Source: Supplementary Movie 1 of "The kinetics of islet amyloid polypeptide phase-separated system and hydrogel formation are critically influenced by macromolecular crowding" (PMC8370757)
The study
The authors use rheology and live confocal microscopy to follow hIAPP, the amyloid peptide of type 2 diabetes, in cell-free solution at the air–water interface (AWI), and test the effects of added viscosity (glycerol) and of crowding agents (dextran, Ficoll).

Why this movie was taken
It is the viscosity condition. 3.6 µM IAPP, 0.4 µM biotinyl-IAPP and 0.08 µM avidin D fluorescein were incubated with 6% glycerol in a 96-well plate well, held upside down at 25°C. Green is fluorescein-avidin bound to biotinyl-IAPP, reporting IAPP assemblies. After a title card, a 3D reconstruction of confocal z stacks (10× objective, 5 µm steps, 1417 × 1417 µm field from the edge of the well) is shown in a wire-frame box, AWI at the front and bulk solution behind. Stacks were collected without gaps for at least 15 h. Scale bar bottom left, 150 µm as far as legible; time colour bar and clock bottom right, hard to read. It is not stated which replicate is shown.

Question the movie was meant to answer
In glycerol, how do the number, distribution and movement of IAPP assemblies at the AWI change over time?

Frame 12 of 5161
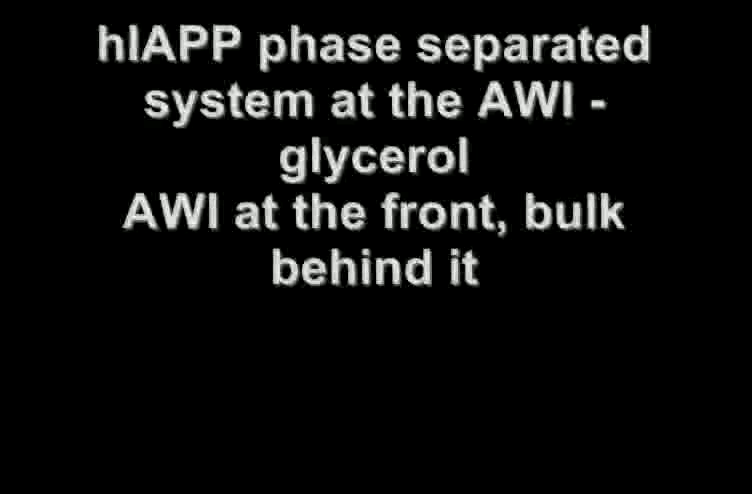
Human IAPP is a 37-residue peptide that pancreatic β-cells co-secrete with insulin, and here it is isolated in a cell-free solution. From other work, the peptide is amphipathic and adsorbs readily to the air–water interface, where crowding and alignment of its chains speed up nucleation and the conversion to β-sheet-rich amyloid. One peptide in ten carries biotin, which binds fluorescein-avidin, so local brightness will report where IAPP gathers. It will not show by itself whether an assembly is liquid-like, gel or fibrillar. Avidin has four biotin sites, so it could also link peptides together.

Glycerol at 6% raises viscosity modestly, which should slow diffusion and perhaps the encounters between assemblies, though it may also alter peptide hydration. The experiment asks how the number, distribution and movement of assemblies at the interface change under these conditions. Because the well is inverted, the interface probably lies below the solution, so sedimentation as well as adsorption could bring assemblies there.

The peptide's current state is unknown, since this frame is only a title card. It calls the system "phase separated" and places the interface in front of the bulk, but that is the authors' interpretation, and no IAPP signal is visible yet to test it.

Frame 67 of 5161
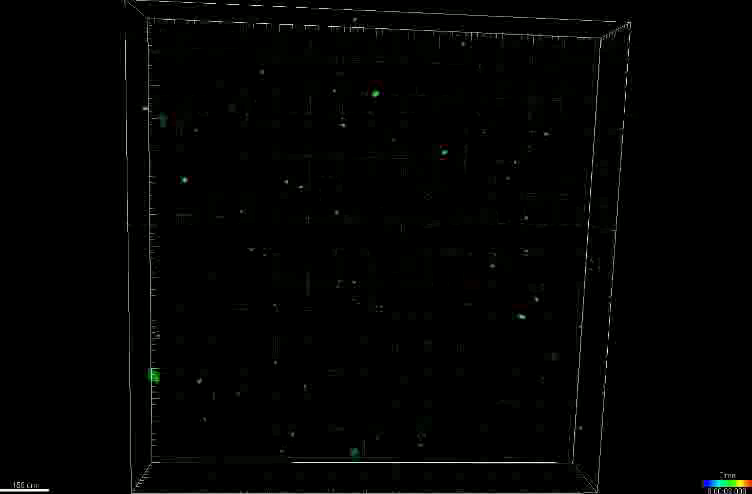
Early in the recording, human IAPP has already gathered into a few discrete assemblies, while most of the peptide is probably still dispersed as monomers or small oligomers too dim to detect at this magnification. Fluorescein-avidin marks only about half a dozen brighter foci and a few dozen faint specks, scattered widely with dark solution between them. The brightest are perhaps 10–25 µm across, far larger than single peptides, so each must hold many labelled molecules.

This sparse pattern would fit nucleation at a few scattered sites, with local growth drawing in peptide. The foci could equally be aggregates carried over from mixing or clusters cross-linked by avidin. A thin adsorbed film of IAPP might also go unseen between them.

The nearly face-on view does not separate assemblies at the interface from those just behind it, and one time point cannot show movement. Because the image may still be fading in, brightness and number are provisional, and the foci do not yet establish liquid-like phase separation.

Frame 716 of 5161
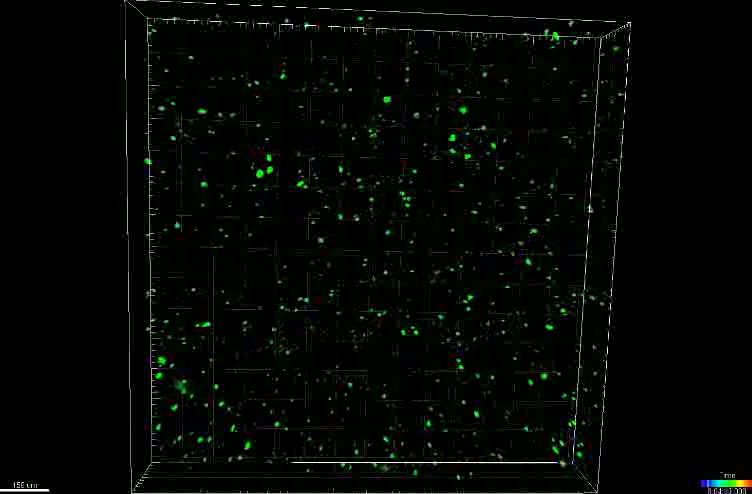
Human IAPP is being carried to the layer as ready-made assemblies, so labelled foci rise from a few dozen to several hundred, well beyond any display fade-in. More than a dozen can be followed gliding in sideways, nearly all in the same direction. Each covers roughly 50–90 µm within nine frames, slows over the next few views and stops, usually where a new fixed focus remains. Shared direction and slowing point to flow in the liquid followed by capture, and the paths are too long to be movement in depth alone. Other foci appear without a visible approach, so nucleation or growth past the detection limit may also contribute. Carried-over particles could supply the gliders.

Captured assemblies move little relative to one another. A bright pair gains a close neighbour, yet all three remain distinct, and I see no clear fusion. The layer as a whole shifts by about 50 µm, quickest at first and roughly opposite to the gliders, so it is not simply swept along with them. Return flow, a moving interfacial layer or stage drift could each do this; independent Brownian wandering would not. Glycerol may be slowing encounters, but this movie has no glycerol-free comparison.

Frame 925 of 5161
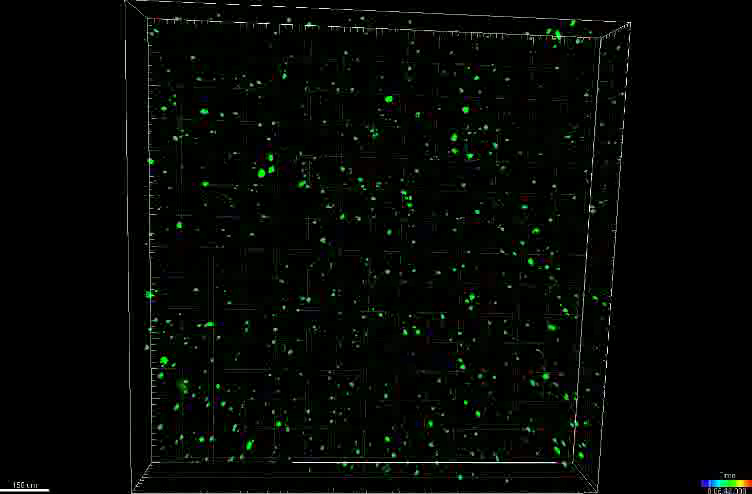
IAPP assemblies are still being added, but more slowly: several hundred foci grow by about a fifth, and many small, dim ones brighten in place. Peptide addition to existing assemblies would explain that brightening, as would their settling further into the interface. I no longer see bodies gliding in across the field as before, so delivery by flow has probably weakened, although gains below the detection limit would be missed.

The assemblies keep almost the same spacing while drifting together sideways by roughly 6 µm, less than before. The close triplet stays three separate bodies, and I see no unambiguous fusion elsewhere. If playback is even across at least 15 h, tens of minutes have passed, long enough for a free 10 µm particle at this modest viscosity to wander detectably. The fixed spacing therefore suggests that something beyond glycerol restrains them, probably an unseen elastic IAPP film or attachment to a surface. In other work, 4 µM IAPP forms an elastic layer at the air–water interface after about half an hour [PMC4989184]. The shared drift fits a moving layer but does not exclude stage drift.

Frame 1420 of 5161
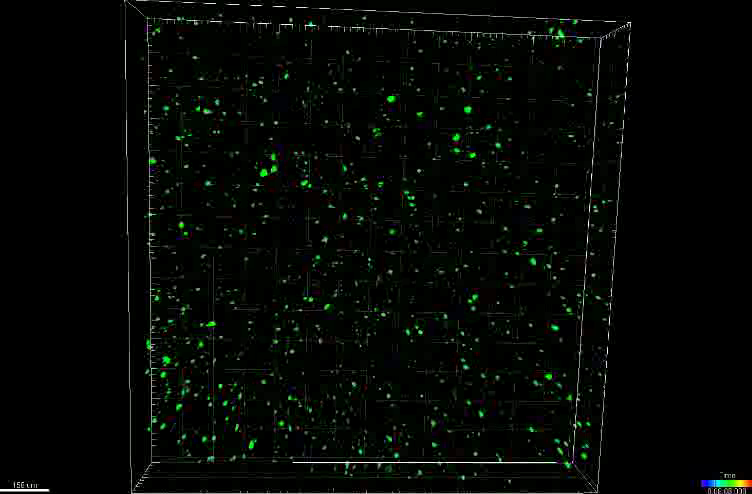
IAPP assemblies are still being added, but no longer evenly. Detectable foci rise by about two-fifths on one side of the field, most densely in one corner, and by about a fifth in the middle, while the opposite third hardly changes. Uniform nucleation across the interface would not give this pattern. Local flow or settling, or a curved meniscus if this corner is near the well wall, could concentrate peptide or assemblies there.

One arrival can be followed. About midway, a compact body appears near the edge that borders the crowded corner, moves about 265 µm within nine frames and a further 60 µm in the next nine, then stops and stays as a separate focus close to older ones. Moving liquid therefore still delivers ready-made assemblies, and the layer captures them.

The larger assemblies resist rearrangement. The triplet remains three bodies, and its neighbours keep their spacing while the population shifts by about 8 µm, supporting shared restraint. Not everything is held, however: a diffuse patch in the crowded corner fades away, and a few foci dim or vanish. They probably left the imaged depth or dispersed, since I see no merger that accounts for them.

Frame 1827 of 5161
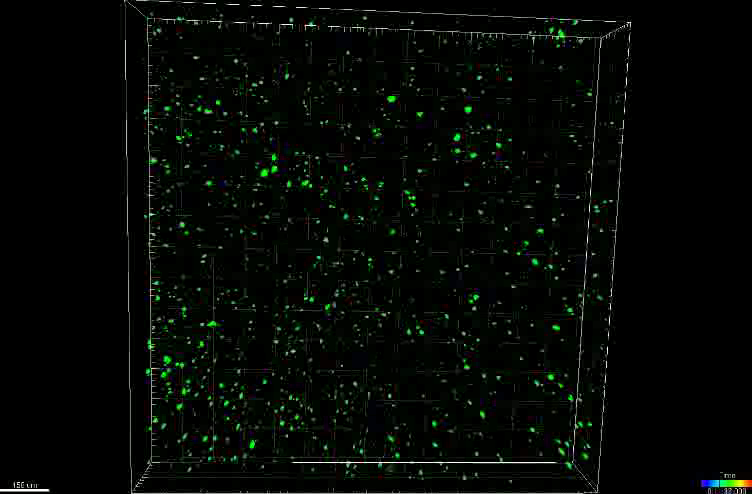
IAPP assemblies keep increasing in number rather than merging into fewer, larger bodies. Small foci fill in gradually along one whole side of the field, by about a fifth, and more slightly toward its middle, while the opposite side gains nothing measurable. This broad gradient makes a purely corner-bound source less likely. Directional flow, a sloping interface or uneven settling could produce it, as could locally favoured nucleation. Delivery clearly contributes: late in the interval a body is caught in passing, then about 200 µm farther on, within nine frames, a new bright focus is fixed between the triplet and an older pair, touching neither visibly.

The large assemblies barely grow, and small ones persist beside them. That argues against rapid coarsening, in which large droplets would absorb or drain their neighbours, and suggests slow exchange or kinetically trapped material. The triplet remains separate, and the landmarks shift together by only about 2–3 µm, consistent with the restrained layer proposed earlier.

One bright focus dims early and stays weak while its neighbours hold position. It may have partly detached, moved in depth or lost material. A cluster near the crowded edge gains adjacent foci without visibly fusing with them.

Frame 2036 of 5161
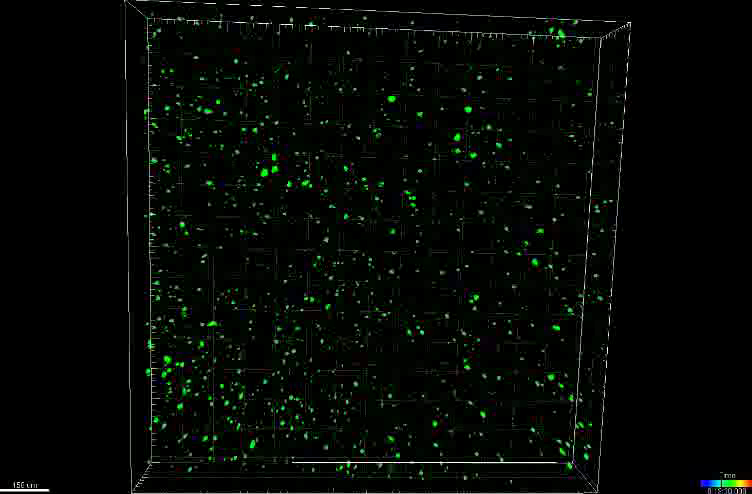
The IAPP layer now holds its place while material is still being added. Large assemblies, including the triplet, keep their positions and spacing to within about 1 µm, and I see no fusion. The shared drift has therefore faded almost completely after slowing over the earlier intervals. A flow that died away after the well was inverted, a surface film that stiffened as peptide accumulated, or a stage that settled would each explain this. Immobility alone does not show that the assemblies have become solid.

Addition continues at about the same pace as before. Faint foci appear between older assemblies on the crowded side and in the middle, roughly a 7% gain there, while the opposite third does not change and the large bodies do not visibly enlarge. Neither depletion of peptide nor a covered surface is therefore limiting yet. A few individual foci still dim, one of them early near the middle of the crowded side, without a neighbour absorbing them. Small changes in depth or local loss of material remain likely, but the rest of the layer stays in place.

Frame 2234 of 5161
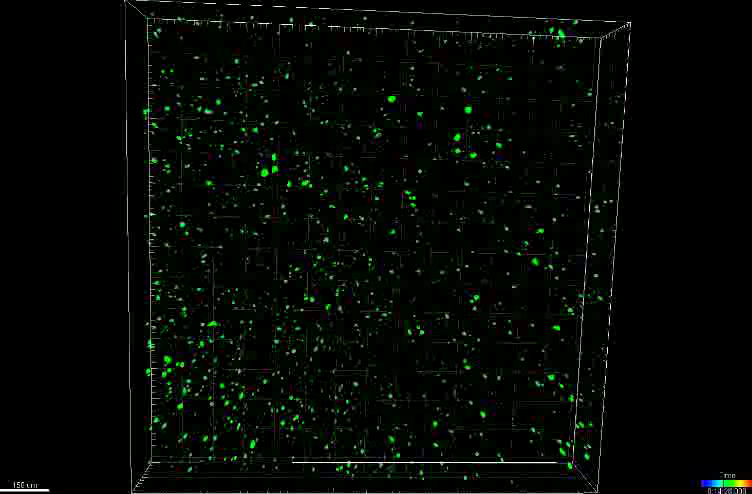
IAPP is still adding small assemblies to an otherwise fixed layer. Faint foci appear and brighten gradually between older ones, mainly on the crowded side and toward the middle of the field, at about the same rate as before. Some peptide, or clusters previously too dim to see, evidently remains available.

The new foci do not gather around the largest assemblies, several of which lie in the sparse half and gain few neighbours. This weakens the idea that large bodies seed satellites and favours an uneven local supply or nucleation rate, though late settling from the bulk would look similar.

The triplet and other large landmarks hold their spacing to within a few micrometres, without visible fusion or clear enlargement. Restraint thus persists while material is added, as expected if assemblies sit in a cohesive film, but their internal state remains untested. A few individual foci dim in place, probably through changes in depth or local loss.

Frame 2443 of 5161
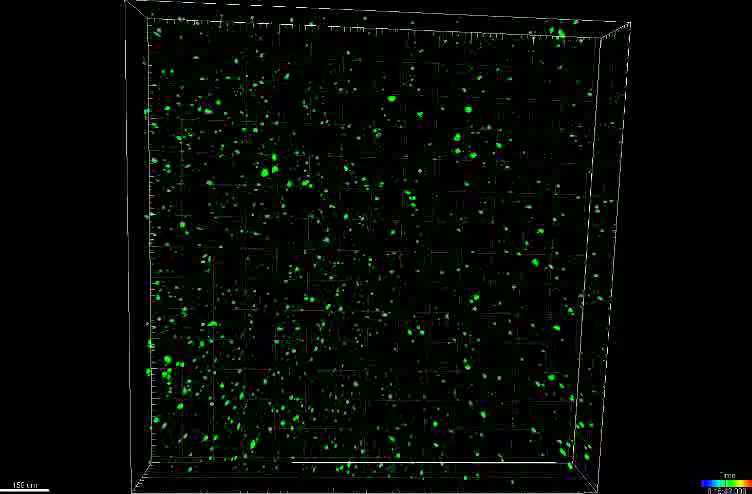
The IAPP layer keeps its arrangement while the crowded side and the middle go on gaining small foci, about 5–6% here, at the same pace as before. The triplet, the other large assemblies and most small foci hold their spacing to about 1 µm, without visible fusion or enlargement. In the crowded corner one existing focus nearly doubles in brightness within nine frames and stays bright, which fits a small assembly docking on it better than slow peptide addition. In the sparser half, which gains little, two neighbouring foci brighten and stay distinct. A few others dim in place, with no neighbour growing to account for them.

The time scale is uncertain. The clock advances by only about 80 seconds over this interval, in even whole-second ticks, whereas the recording is said to last at least 15 h; it may be counting stacks rather than real time. Even 80 seconds would let a free 10 µm particle wander 3–4 µm, and smaller ones farther, while the landmarks stay within about 1 µm of one another. Restraint by a cohesive film or attachment is therefore likely on either reading, although the settled bodies may also be slowed by the interface itself.

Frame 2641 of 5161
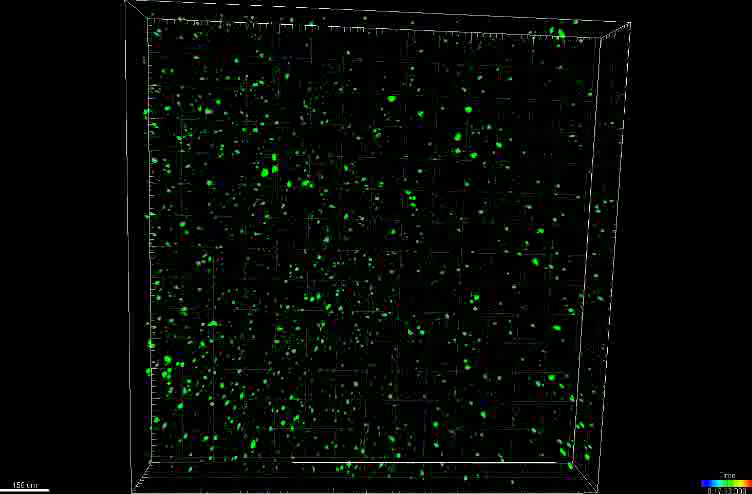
IAPP is still adding assemblies to a layer that otherwise stays in place, and one of them is delivered in view. About midway through the interval a bright body is caught about 190 µm from an older pair, toward the edge that borders the crowded corner; nine frames later it has gone from there and a third focus sits beside the pair, where it persists as a separate body. Flow in the liquid, followed by capture, explains this better than nucleation on the spot. Smaller foci become detectable gradually, mainly in the middle of the field and toward its crowded side, and for these local nucleation, growth past the detection limit or arrival remain open.

The large assemblies neither enlarge visibly nor move apart by more than a micrometre or two, and the triplet remains unfused. New labelled material thus becomes visible as separate foci rather than measurably enlarging the largest bodies, which fits slow exchange between assemblies. A few existing foci dim without an obvious recipient neighbour, so local loss or small depth changes continue. Close neighbours staying distinct is compatible with gel-like or film-bound assemblies, but does not show that they are solid.

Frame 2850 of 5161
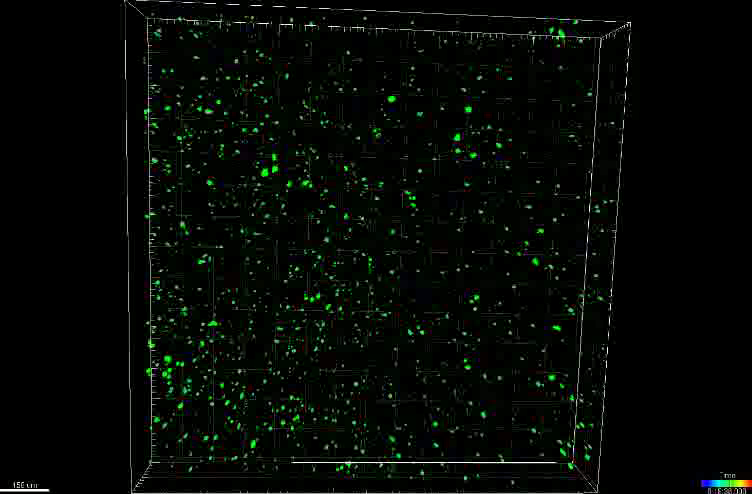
The IAPP layer remains mostly fixed, with slow, local turnover rather than wholesale reorganisation. The triplet and other large assemblies keep their spacing, without clear enlargement or fusion. The third focus that landed beside an older pair also persists as a separate body, and close contact has still not led to merging. This fits gel-like material or restraint by a surface film, but a gap between the bodies could also explain it.

A few small foci become more distinct in the middle and on the crowded side, but net addition is too slight to separate confidently from image fluctuation. In the sparser half, one fairly bright focus is much dimmer by the end, while its neighbours hold position and none clearly gains material. Partial detachment or a change in depth would explain this more simply than transfer to a neighbour; dissolution remains possible. Growth of the layer has probably slowed, though small clusters below detection could still be adding peptide.

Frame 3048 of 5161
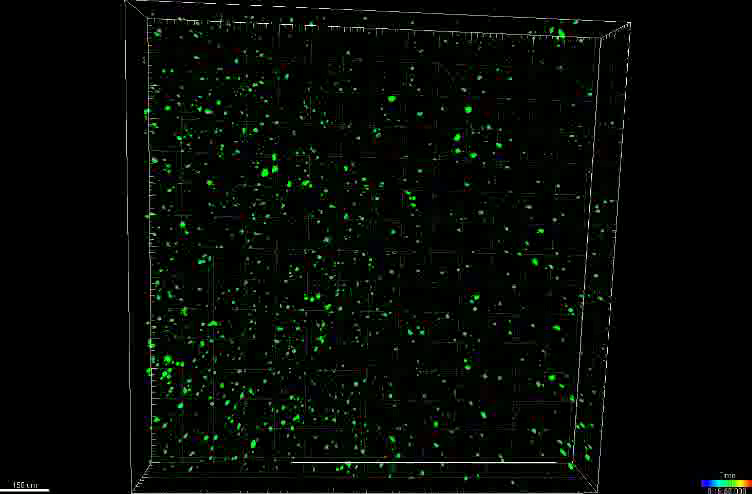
The IAPP layer remains in slow local turnover, with material gained at a few sites and no general reorganisation. The clearest gain is one previously faint focus on the crowded side, which brightens about midway through the interval and stays bright, while another in the middle strengthens near the end. Each brightens in place without a visible neighbour moving in. This fits continued addition of labelled peptide, or clusters too small to see, though a small shift in depth could look the same. The total number does not change beyond image flicker, so the slowing of addition continues.

The large assemblies keep their spacing to within a few micrometres. The triplet stays three bodies, perhaps slightly smaller or dimmer, but too little to show that material is leaving it for smaller assemblies. The row of close foci in the middle also stays unfused. Since the shared drift faded, the landmarks have kept their relative positions to within about 1–2 µm, which supports restraint more strongly than the stillness of any single interval.

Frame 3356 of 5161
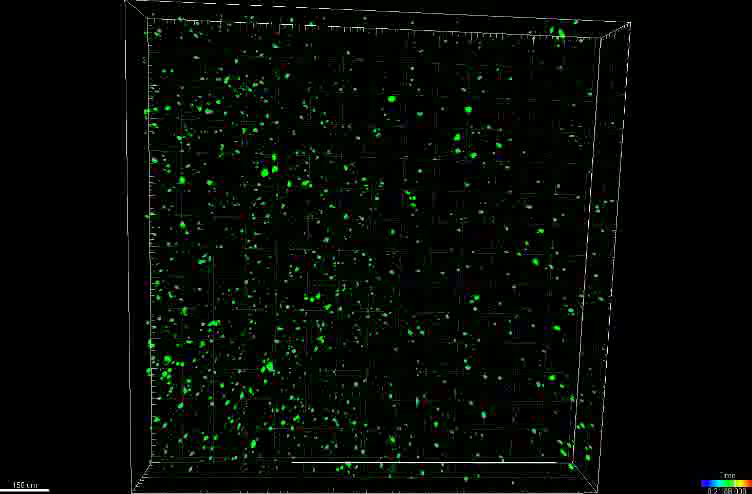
IAPP assemblies can reach the interface already large. Early in the interval a bright body is caught about 160 µm from its final place, toward the edge that borders the crowded corner; nine frames later it is gone from there, and a body roughly 20–40 µm long sits on the crowded side, where only small foci lay before, and stays put. This is transport through the liquid followed by capture, not growth from a local nucleus. Whether the material formed in the bulk, came loose from a wall or was sheared from elsewhere in the layer is not shown.

The newcomer starts soft-edged and later looks more compact and uneven, with a small focus beside it. It could be settling into the layer or contracting, but it does not visibly spread, round up or absorb its neighbours. They and the triplet keep their spacing, which suggests prompt capture by an already restrained layer. Just before the end a second sizeable body, roughly 25 µm across, appears abruptly higher on the crowded side; I see no approach for this one, and its persistence is untested. The sparse third loses a few foci.

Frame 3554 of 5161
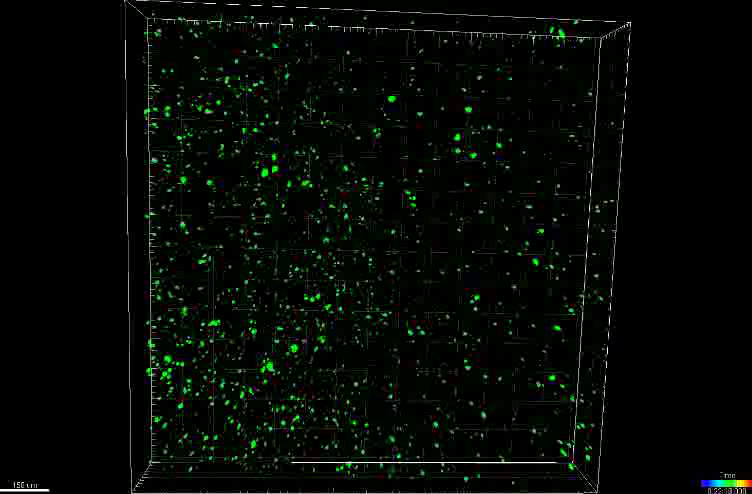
IAPP delivery continues, with two more arrivals on the crowded side. Early in the interval a body is caught near the edge that borders the crowded corner, and nine frames later, about 330 µm away, a new assembly forms a fixed bright spot beside small foci and sharpens over the next few views. Flow with capture explains this best. Midway, a body roughly 20–30 µm across appears abruptly about 100 µm from the earlier large newcomer, where only a moderate focus lay before. It shows no growing stage and no neighbours converge on it, so delivery again fits better than growth in place, although its approach is not seen. The body that appeared at the close of the last interval also persists, so these arrivals are repeated events, all on the crowded side.

The newcomers stay put, neither visibly spreading nor fusing. The triplet and other landmarks keep their spacing, so landing does not visibly disturb the layer. Free bodies crossing hundreds of micrometres past fixed neighbours also show that the liquid still flows and that the layer's stillness is a local restraint. A few small foci dim elsewhere, without an obvious recipient.

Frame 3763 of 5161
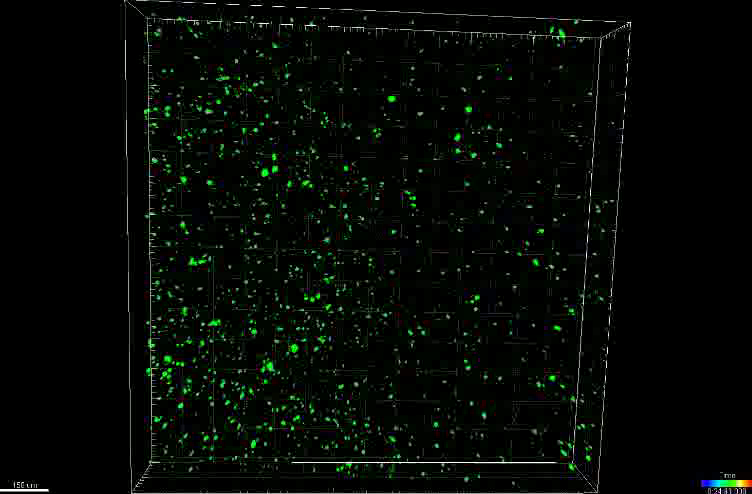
Another sizeable IAPP body joins the crowded side abruptly and docks beside an older one. Early in the interval an irregular body roughly 25 µm across appears within a few micrometres of an elongated assembly of similar length that was already there, and the two then stay in place as a pair about 55 µm long. No neighbours visibly converge to build the newcomer, so delivery from the solution again fits better than gradual growth, though its approach is not seen. Late in the interval a smaller delivery is seen under way: a body moves about 190 µm and then about 50 µm in successive nine-frame steps and stops in a group of foci on the same side. All the followed landings end at the crowded side or middle, which strengthens the case for uneven delivery by flow.

The docked pair does not merge or visibly round up, as low-viscosity droplets in true contact should. This favours slow, gel-like or more solid material, although a narrow gap may separate them. Elsewhere the earlier arrivals and the triplet hold their positions. A few small foci strengthen, while one fairly bright focus in the sparser half dims without an obvious recipient.

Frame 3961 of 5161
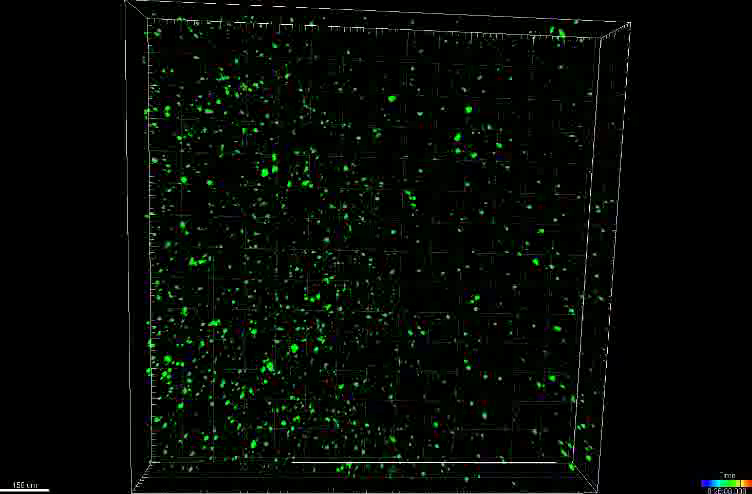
The IAPP layer settles back to near-stasis, and no further large body arrives. The sudden newcomers on the crowded side were therefore probably intermittent deliveries rather than the start of a steady rain, though this interval is short. All stay where they landed. The irregular body and the older assembly beside it keep their outlines and do not merge, so any relaxation is too slow to see here. That fits gel-like or more solid material, or bodies pinned in a film or not truly in contact.

The older large assemblies and the triplet hold their spacing without fusing. Small foci show only slight turnover: a few on the crowded side look stronger, including some beside the triplet that brighten as separate elongated spots, while some moderately bright ones toward the middle dim in place with no neighbour clearly gaining. Small depth changes or local loss could explain the dimming, and total number does not change beyond image fluctuation.

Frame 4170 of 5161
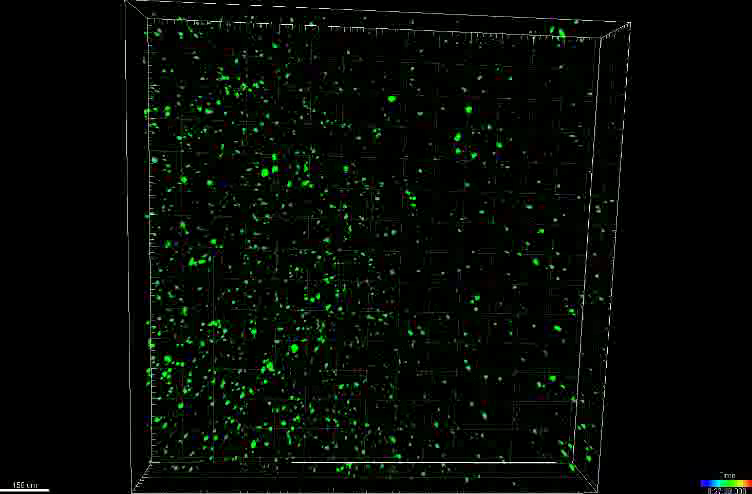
The IAPP layer stays fixed while labelled material arrives again on the crowded side, where foci rise by about 5%; the middle gains less. The clearest addition is a compact focus, roughly 15 µm across. Early in the interval a body is caught about 125 µm away, and nine frames later it has gone and the focus is in place, some 90 µm from the docked pair, where it persists. The new body was therefore carried in, as several earlier ones were, rather than grown on the spot. At least two faint foci, one near the crowded edge and one toward the middle, also brighten in place, as continued peptide addition would predict.

The docked pair and the other large assemblies neither merge nor round up, and the triplet remains unfused. In the sparser half, a close pair weakens until mainly one spot remains. The survivor does not enlarge, which argues against fusion and favours local loss or a change in depth. The sparse third has slowly lost about a sixth of its detectable foci over the preceding intervals, so the crowded-to-sparse contrast is now at its strongest.

